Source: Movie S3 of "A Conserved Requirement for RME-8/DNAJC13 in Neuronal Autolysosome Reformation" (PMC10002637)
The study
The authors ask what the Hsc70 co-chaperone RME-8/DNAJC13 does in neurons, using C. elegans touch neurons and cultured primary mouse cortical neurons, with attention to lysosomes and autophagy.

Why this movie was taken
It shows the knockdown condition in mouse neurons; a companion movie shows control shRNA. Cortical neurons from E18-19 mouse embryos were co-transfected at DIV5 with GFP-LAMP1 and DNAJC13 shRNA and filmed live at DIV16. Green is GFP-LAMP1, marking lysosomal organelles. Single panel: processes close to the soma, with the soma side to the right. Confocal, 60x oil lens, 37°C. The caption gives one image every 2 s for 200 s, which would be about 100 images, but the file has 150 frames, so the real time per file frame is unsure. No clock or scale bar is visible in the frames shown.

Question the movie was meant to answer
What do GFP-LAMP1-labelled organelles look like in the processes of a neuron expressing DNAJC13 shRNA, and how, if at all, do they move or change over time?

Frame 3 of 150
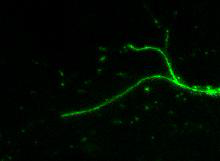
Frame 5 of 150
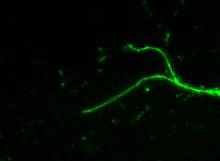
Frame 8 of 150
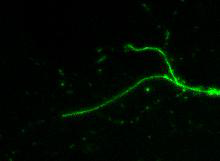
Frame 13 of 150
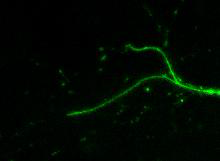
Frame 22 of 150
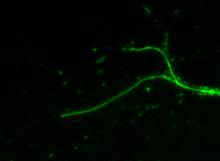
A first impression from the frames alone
The long tubule repeatedly stops at the same place, as if the neurite holds a fixed capture or barrier site. Seen: the tip returns to nearly the same reach, roughly an eighth longer than at the start, at frames 3, 8-9, 18-22, 42-52, 73-81, 89-90 and about 107. It gets there both by growing out and by falling back. Between visits it ranges from over a third longer than the start to clearly shorter. A stationary spot near the branch's bend stays fixed, so stage drift is not the cause. The organelle that arrives late hovers just beyond this same stretch (99-111). Inference: a simple motor-versus-tension balance should give a spread of lengths, or a stop that shifts as membrane supply changes. A repeated stop reached from both directions suggests a local feature, such as a microtubule end or polarity change, an ER contact, an actin patch or a narrow point. The notes record single stops but not this shared dwell site.

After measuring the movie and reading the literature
Lysosome tubule wanders; fixed stopping site not shown
In one mouse neuron with DNAJC13 knocked down, the tip of one long lysosomal tubule slides back and forth and often passes through one stretch, but apart from a single long pause this is about what wandering around an average length would give.

Not testable here: repetition in other knockdown neurons and any label for actin, ER or microtubules. Everything below is one tubule in one neuron.

A neuron lacking DNAJC13 carries a LAMP1 tubule whose tip slides along its neurite. The first reader proposed that the tip keeps stopping at one place, so the neurite must hold a barrier or capture site. I tracked the tip in all 150 frames. The named frames do lie close together, at x about 59-65, and the tip enters from both directions. A fixed spot is stable to under half a pixel. The returns are real.

The fixed site is not supported. The place is the tip's average position in frames 1-107 (x=64.3), which a wandering tip crosses from both sides. It makes 14 visits, against 13-14 expected. A site chosen from frames 1-53 holds 12 of the next 54 frames, against 11 expected (p=0.49). In 0 of the last 33 frames is the tip in the band, and it is as still or stiller near x=88.

Some measurements lean the other way. Over frames 1-107 the best 6-pixel window holds 36 frames (null 26, p about 0.02) and the best 3-pixel window 24 (null 16, p=0.005-0.015) when nulls are matched to the observed variance. Without matching, p is 0.17 and 0.065. A three-mode position fit beats one mode, ignoring serial dependence. The excess rests on one pause, frames 43-53: without it, 25 of 96 frames against 24 expected. Simulated strong sites are detected in 90-95% of runs and a moderate one in 59%, so a weak or brief site remains possible.

The file also sharpens the stop. Position x=64 is a compression-block edge, and the tip looks cut there in frames 46-53 and 89. Recompression tests move the tip by under half a pixel in nearly all cases, so compression does not create the returns.

No other movie has a comparable tubule. The source caption already reports 'oscillatory movement'; Figures 4 and 7, the mouse experiments, hold no time data. The nearest known result is lysosome vesicles stalling at labelled dendritic actin patches; tubules extending and retracting are known elsewhere.

My reading, about 75%: wandering around an average length, plus one pause. The motor, tension or microtubule cause is untested.

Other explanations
1. Weak or short-lived local tether or barrier (actin patch, ER contact, microtubule end, narrowing): about 15%. For: nominal occupancy excess, the f43-53 pause. A late organelle dwells at x 53-56 in f102-113, near but distal to the 60-66 window, so it does not mark the same place. Against: split test, no excess of visits, mobility not significantly lower, lost after f117. f114-117, when the tip reads x 64-67, coincide with that organelle reaching the tip, so are not an independent visit. No candidate structure is labelled.
2. Compression creating the whole peak: about 5%. For: x=64 is a block edge; histogram peaks at x 63-65 and 78-79. Against: synthetic JPEG quality 80 shifts the tip by under 0.5 px and shifted, recompressed real frames (quality 80, 70) give 95th-percentile errors of 0.24-0.45 px. It sharpens the peak; it does not make the returns.
3. Repeated end of one microtubule: about 4%. In vitro, kinesin-pulled tubes reach plus ends and retract and extend again. The tip goes well beyond the band in f28-40; no microtubule label.
4. Drift or focus: about 1%. Reference spot stable.

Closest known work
Nearest opened: PMC6669925: LAMP1 lysosomes in dendrites of cultured hippocampal neurons stall at F-actin patches, by physical barrier and myosin V, with actin label and shifted-mask controls. Same kind of proposed feature; vesicles, not a tubule tip. What would be left as new is a fixed stop for a tubule tip, which the data do not establish.
PMC10002637 (opened): same movie; oscillating tubules, no stop site.
PMC12459091 (opened): lysosomal tubules extend by JIP4 and retract by RILPL1-dynein after LRRK2 activation; same two-way movement, not in neurites, no fixed site in the passages read.
PMC7090928 (opened): tubes in vitro extend, retract and extend again at microtubule ends; reconstituted.
PMC10621996 (opened): dynamic tubular lysosomes on ER in fibroblasts; no dwell site in the passages read.
Search results only, not opened: PMC5412567, PMC9145274, PMC8302662.

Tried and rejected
Drift. JPEG blocks as sole cause. Coupling to the short tubule: position correlation -0.06, step correlation -0.04. Mean-reverting nulls, Gaussian and bootstrap, variance-matched and not, with and without snapping. Lower mobility in the band: not significant. Site chosen early and tested later: no prediction. Late organelle marking the same place: it dwells at x 53-56. Splice at brightness jumps: none found. S1 tip as replicate: different system, first 7 frames sit at the search limit.

